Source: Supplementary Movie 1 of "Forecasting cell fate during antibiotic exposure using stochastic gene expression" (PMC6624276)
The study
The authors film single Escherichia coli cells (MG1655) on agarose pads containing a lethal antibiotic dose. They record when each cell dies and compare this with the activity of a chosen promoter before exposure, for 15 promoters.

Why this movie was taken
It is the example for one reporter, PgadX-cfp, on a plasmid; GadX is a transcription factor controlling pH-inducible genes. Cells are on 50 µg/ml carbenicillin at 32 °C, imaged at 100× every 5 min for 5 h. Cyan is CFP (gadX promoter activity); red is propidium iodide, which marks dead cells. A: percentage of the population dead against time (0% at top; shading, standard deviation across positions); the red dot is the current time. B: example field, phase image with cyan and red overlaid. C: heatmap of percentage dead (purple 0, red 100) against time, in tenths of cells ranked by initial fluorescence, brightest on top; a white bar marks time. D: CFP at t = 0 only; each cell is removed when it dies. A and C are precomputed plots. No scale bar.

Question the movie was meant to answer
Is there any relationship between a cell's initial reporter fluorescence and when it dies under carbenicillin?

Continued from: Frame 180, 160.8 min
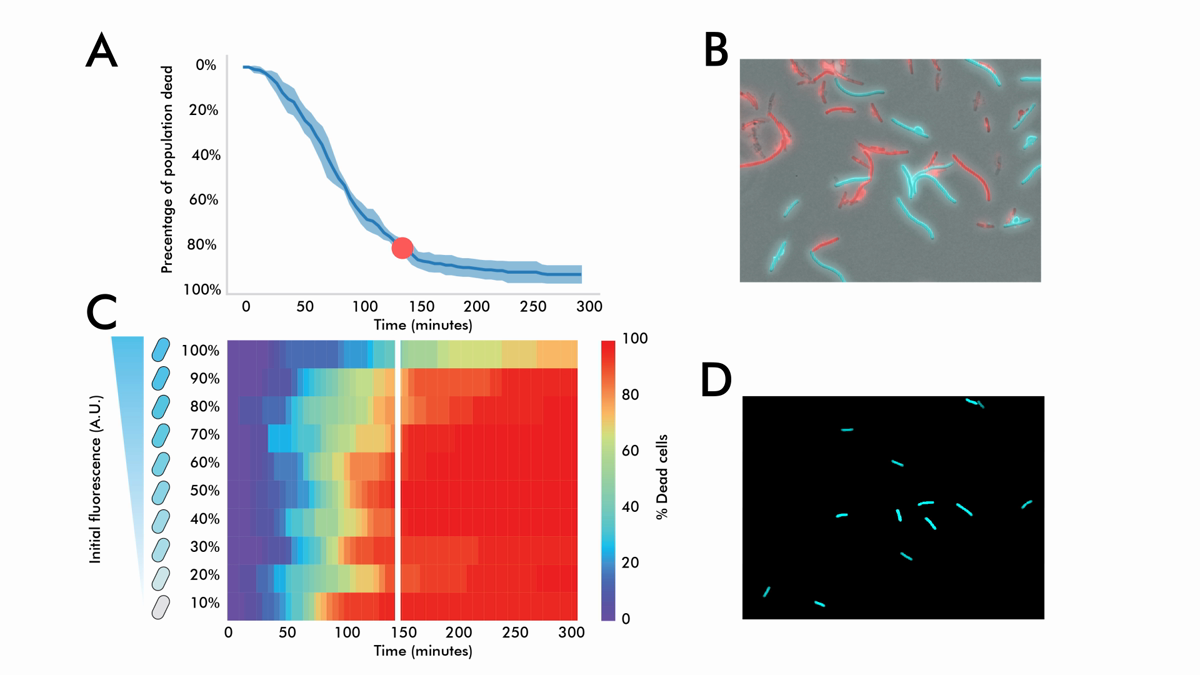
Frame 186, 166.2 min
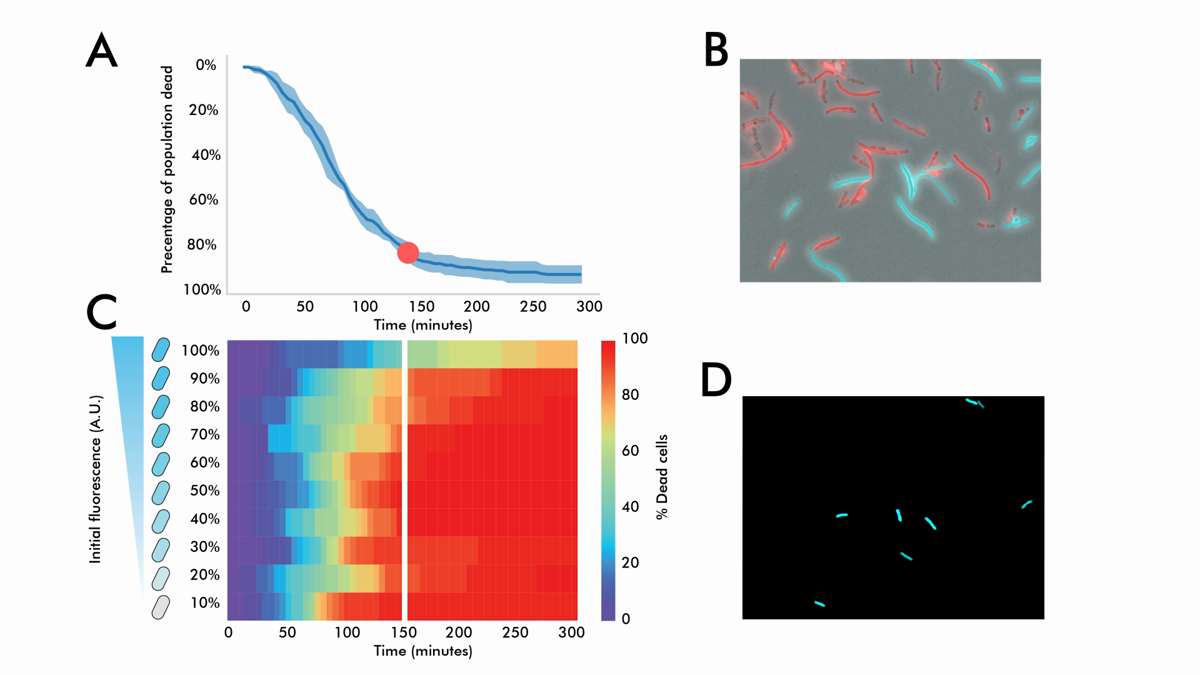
Carbenicillin now breaks cells that had kept substantial CFP, taking the dead fraction to about 83% (roughly 140-150 min of exposure by the plots' markers). The bulged rods in the upper-central area and at lower left abruptly exchange CFP for propidium iodide, so their bulges preceded rupture. The bulged cells at lower right and the right edge still retain CFP, so the time from bulge to rupture varies.

The curved cell near the upper edge fails in two steps: its CFP disappears while propidium iodide is still faint, then the dye fills its length. As in the earlier curved cell, soluble protein probably escapes before dye binding becomes strong. An arching cell in the bright central cluster now dims without clear propidium iodide, perhaps an early leak.

Founders matching the newly dead cells vanish from the initial-CFP panel one image later. A founder inside the central cluster leaves with them, although a CFP-positive member of that cluster still looks intact, so the panel's death calls and visible failure do not coincide exactly. About half of the brightest tenth is now dead, while its remaining members outlast most dimmer cells.

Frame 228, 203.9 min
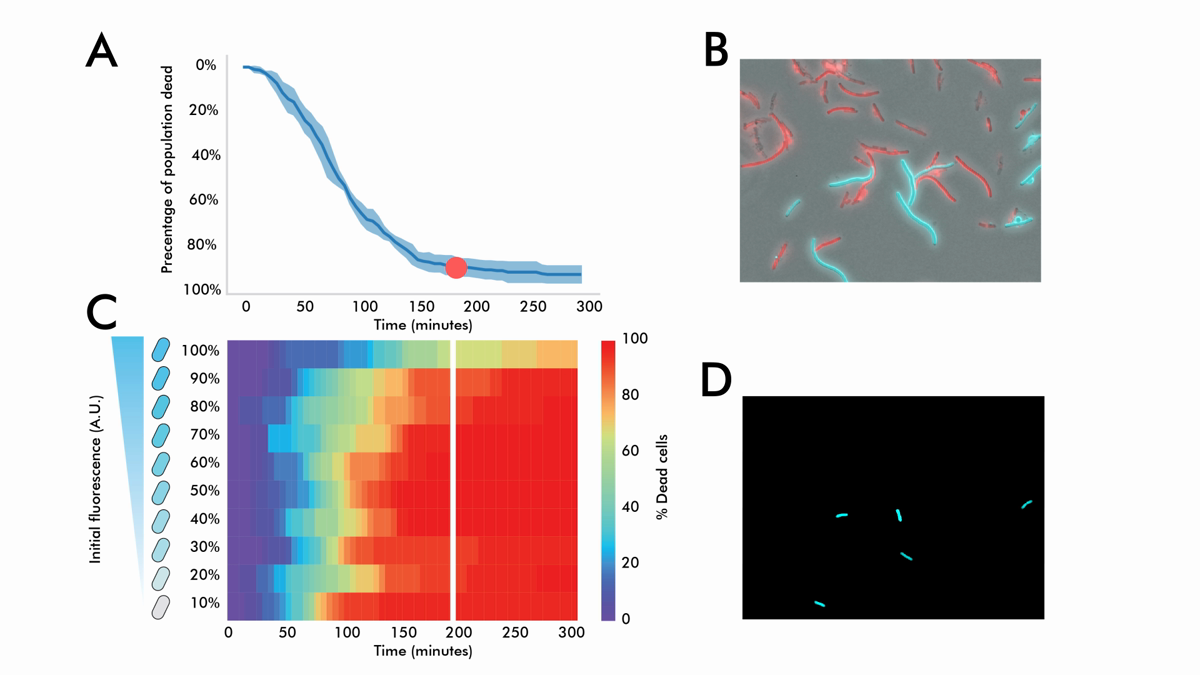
Carbenicillin killing is settling into a slow tail: the dead fraction rises only from about 83% to 90% (roughly 185-195 min of exposure by the plots' markers). The arching central cell that had dimmed takes up propidium iodide along its length, confirming the suspected leak. Two CFP-positive cells in the upper-right corner fail next, one after the other, the first after bulging, and an upper-right founder leaves the initial-CFP panel as they do.

The remaining survivors are mostly CFP-positive. Long cells in the central group and at the lower left keep extending, so they look like slowly failing, drug-tolerant cells rather than dormant persisters. The short rod to the left of the central group barely lengthens and could be nearer to growth arrest. A right-edge rod newly bulges while keeping its CFP, and the bulged lower-right cell still holds.

The brightest tenth is now about two-thirds dead, against roughly 90% or more elsewhere. High initial gadX expression is therefore enriched in this tail, though slower growth could underlie both.

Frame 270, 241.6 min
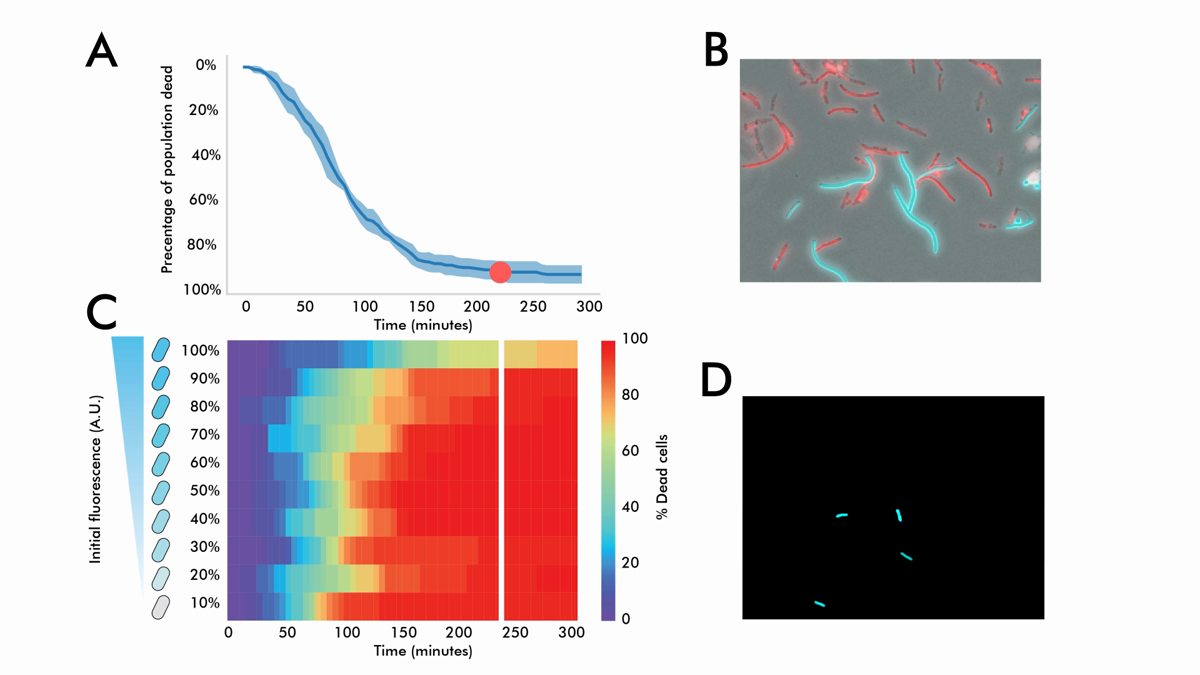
Carbenicillin is now killing very slowly, with the dead fraction creeping from about 90% to 91–92% (roughly 220–235 min of exposure by the plots' markers), but the two deformed right-edge cells finally give way. The upper one rounds up as its CFP thins, and propidium iodide then builds in it over the next 10–15 min. The lower one balloons within one 5 min step and its interior turns pale as dye signal rises over remaining CFP, which otherwise persists in small vesicles at its margin. Their weakened walls no longer hold a rod shape, and the dye indicates that both envelopes have failed. The right-edge founder leaves the initial-CFP panel as the lower cell balloons.

The long survivors in the central group keep their CFP and are still extending: the upper member of the pair lengthens by about a third between 190 and 230 min, and the cell on the left of the group by more. The pair's lower member lengthens less. Growth under the drug is therefore compatible with very late survival in these cells. The short rod beside them barely grows, and the bulged lower-right cell still holds.

About a third of the brightest tenth remains alive, while the other tenths are almost entirely dead. The late survivors are therefore concentrated among cells with high initial gadX expression, though most such cells still died.

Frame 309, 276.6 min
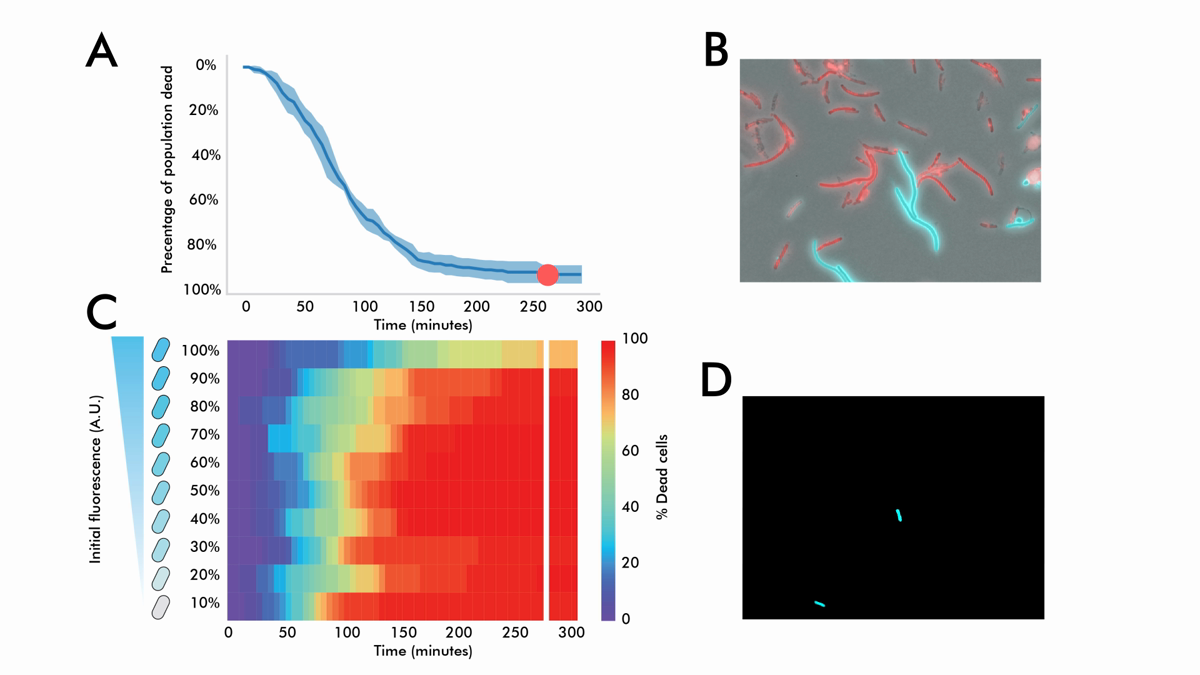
Carbenicillin is still breaking down late survivors, although the dead fraction rises only to about 93% (roughly 265–280 min of exposure by the plots' markers). A slender CFP-positive filament in the former bright cluster loses its CFP first and then shows propidium iodide over the following images. The long, CFP-positive cell on the left of the central group then loses its CFP within one imaging step and fills with propidium iodide in the next, keeping its rod shape. It had been lengthening right up to this failure. Its founder leaves the initial-CFP panel at once.

The short rod beside that group fails differently: its CFP fades gradually, leaving a pale remnant with at most faint propidium iodide. It is probably leaking slowly, so its scant growth, which I had suggested might be near arrest, did not protect it.

The long pair in the central group stays CFP-bright; its upper member still extends, whereas its lower member has stopped. At lower left, a second bright filament grows into view alongside the first. The panel drops a founder near the pair's lower member, although that cell looks alive, so its death call remains doubtful.

About a quarter of the brightest tenth survives, against almost none elsewhere: high initial gadX expression goes with survival without ensuring it.

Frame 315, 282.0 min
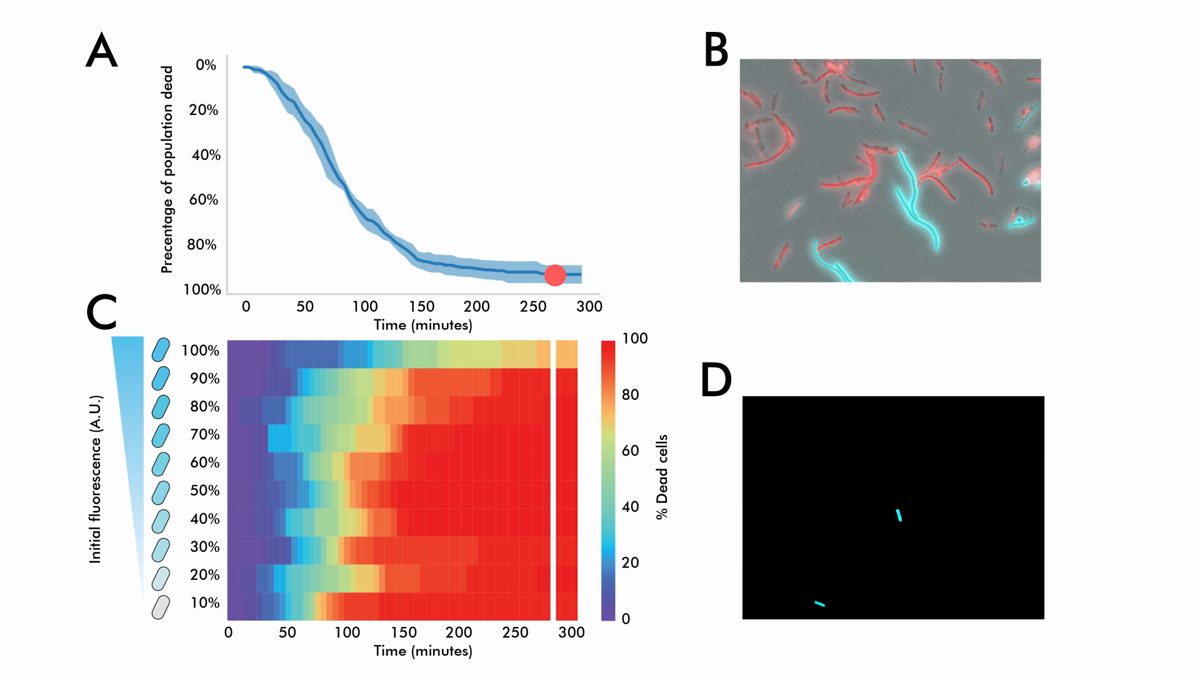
Carbenicillin has almost stopped adding deaths: the population stays near 93% dead and the brightest tenth stays about 70–75% dead, with almost no survivors elsewhere. What changes is mainly in cells already failing. The short rod left of the central group loses its remaining CFP haze and shows propidium iodide a little more clearly, which supports slow leakage ending in envelope failure. The lower rounded body at the right edge keeps its propidium iodide while its residual CFP goes on declining slowly, as expected of a cell whose envelope has already failed.

The long central pair and the lower-left cells keep their CFP and rod shape, and the tip of the second lower-left filament advances a little further. The two founders left in the initial-CFP panel lie at the pair's upper member and at the lower-left group. Retained CFP and continued extension argue for intact envelopes, but not for an ability to regrow once the drug is gone. The bulged lower-right cell also still holds CFP.

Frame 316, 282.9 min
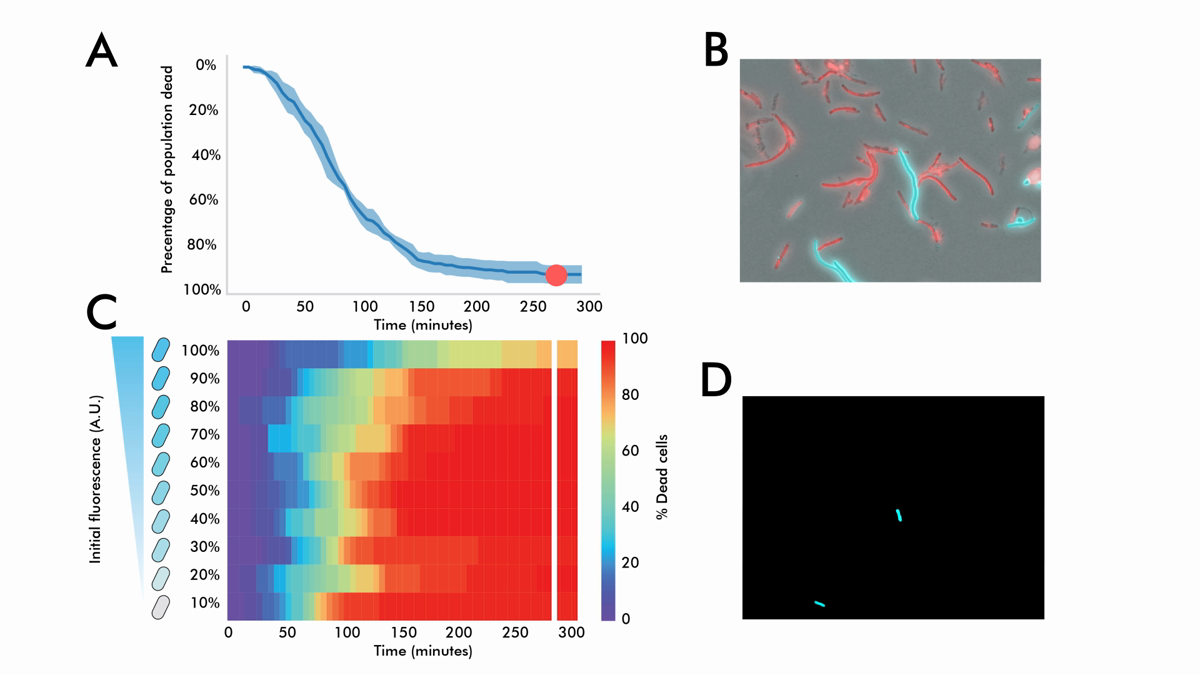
Carbenicillin finally breaks the lower member of the long central pair. Within about one imaging step, this brightly CFP-positive cell loses essentially all its CFP and becomes a thinner, uneven remnant labelled with propidium iodide. The thinning fits sudden loss of turgor. The dye is diffuse around its far end, so the wall probably gave way there and expelled nucleic acid, whereas the rest kept a rod-like outline. The cell showed no obvious bulge or dimming beforehand, so bright CFP and a smooth shape did not mean it was safe.

Its touching upper partner stays intact and equally CFP-bright, so similar expression and a shared environment still leave the moment of failure variable. The lower-left cells and bulged lower-right cell also hold.

The lower cell's founder had already left the initial-CFP panel, so that doubtful death call now looks early rather than misplaced. One more death leaves the population near 93% dead, and the brightest tenth still contains nearly all survivors.

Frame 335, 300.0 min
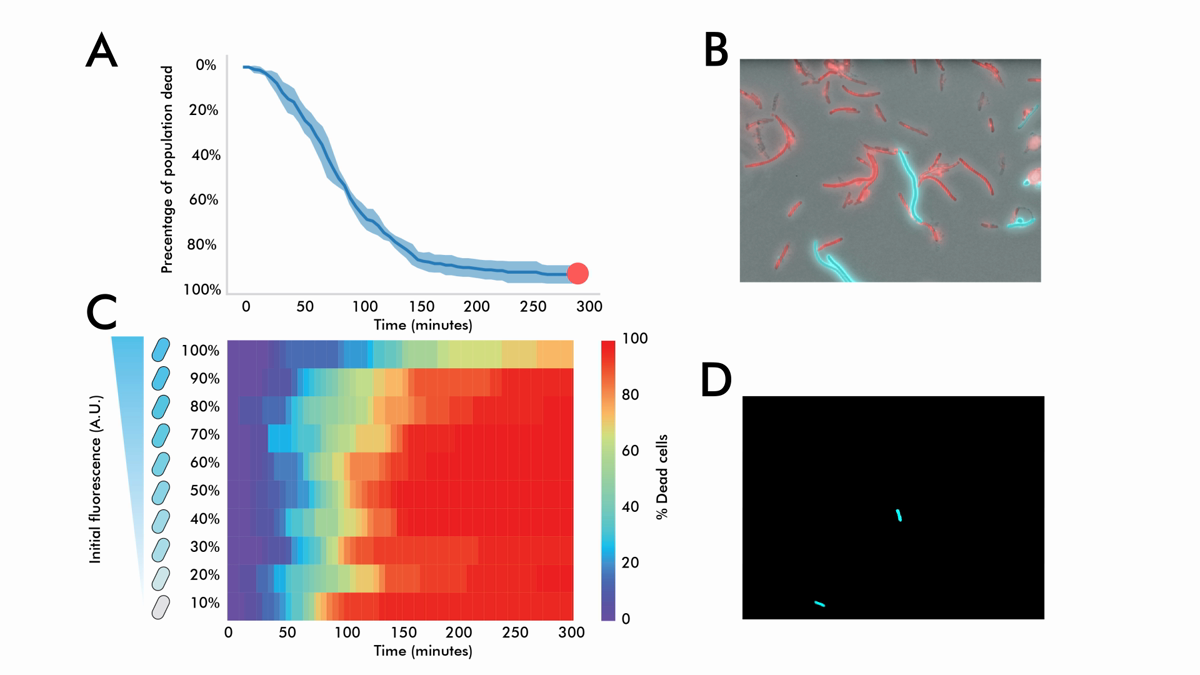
Carbenicillin killing has reached its plateau: the population stays near 93% dead, and the only further failure is in a cell that was already leaking. The short rod left of the central group turns from a pale, swollen-looking remnant into a smaller, distinct body marked with propidium iodide. This confirms its envelope failure and suggests that its remaining contents drained out as turgor was lost.

The upper central partner, the lower-left cells, the bulged lower-right cell and a slender rod at upper right keep their CFP, so their envelopes probably still hold protein. The second lower-left filament is still pushing its tip forward, so at least one survivor is growing rather than arrested after nearly 5 h in the drug. Whether any of them could regrow is untested.

The run therefore supports a relationship: about a quarter of the brightest tenth survives, against almost none elsewhere, and the dimmest tenth dies earliest overall. The relationship is neither strictly graded nor decisive for individuals, since intermediate tenths overlap and most bright cells die. GadX-dependent stress protection could contribute, but slower growth before exposure could raise CFP and delay wall failure too. The movie cannot separate these causes.

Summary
Carbenicillin blocks peptidoglycan cross-linking, so cells that keep extending weak wall eventually rupture under turgor. Propidium iodide then enters and CFP escapes. By the plots' own markers (frame labels run about 30 min ahead early on, shrinking to about 5 min at the end), the first visible death came at about 5–10 min. Deaths then accelerated, reaching about a third of the population by 60–65 min, half by 80–85 min and 70% by 110–120 min.

Most surviving rods lengthened with little sign of division, consistent with blocked septation. Some bulged before rupturing; others lost CFP before propidium iodide became strong; others failed within one imaging step. Killing slowed after about 150 min (roughly 85% dead) and levelled near 93%. Very dim cells were mostly gone by about 120 min, including several that had elongated greatly. The last intact cells were mostly bright filaments, some still extending near the end. Their retained CFP suggests sealed envelopes, but regrowth was not tested.

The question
Yes, but mainly at the extremes, so the movie answers partly. Cells with the highest initial gadX expression tended to die later. At frame 89.8 about half of the dimmest tenth was dead, against about one in seven of the brightest; at 139.2, almost all against about a quarter. At 241.6 and 300.0 survivors came almost entirely from the brightest tenth, about a quarter of which lasted. The founders left in the initial-CFP panel were also bright.

The intermediate tenths are poorly ordered, and most bright cells died, so expression predicts individual fate weakly. In the example field, panel removal also differed from visible failure: some founders left many minutes late, and two right-hand cells were removed at about 85 min yet kept CFP to the end. The movie shows association, not protection by GadX; growth rate or plasmid copy number could underlie it. In other work with ciprofloxacin, gadX promoter activity favoured survival and growth rate opposed it (PMC12172483).

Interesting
1. The two longest central filaments lengthened about fivefold yet stayed bright, and the lower one even brightened (0.0 to 241.6), so they probably kept making CFP; the gadX promoter may stay active or be induced during exposure. Moderately confident, since bright cells sit at the display ceiling. Test: quantify total CFP per cell alongside a constitutive reporter on the same plasmid.

2. Envelope failure took several routes: bulges that often lasted from 5 min to over an hour, CFP loss before strong propidium iodide, or abrupt rupture. In cephalexin-treated E. coli, bulges lasted about 3 min without osmotic support and tens of minutes with it (PMC8372035), so turgor or breach size may decide which. Confident that the routes differ, unsure why. Test: image every few seconds with membrane and periplasmic markers, varying osmolarity.

3. Growth arrest did not mark the survivors. The upper central filament lengthened by about two-thirds between 190 and 295 min and lived, its lower partner stopped by about 230 min and then ruptured, and the short rod that stopped early also died. Initial growth may still matter, but elongation rate alone does not set death time. Moderate confidence, from few cells. Test: measure each cell's growth before and during exposure, then wash out the drug, score regrowth and compare a gadX deletion.

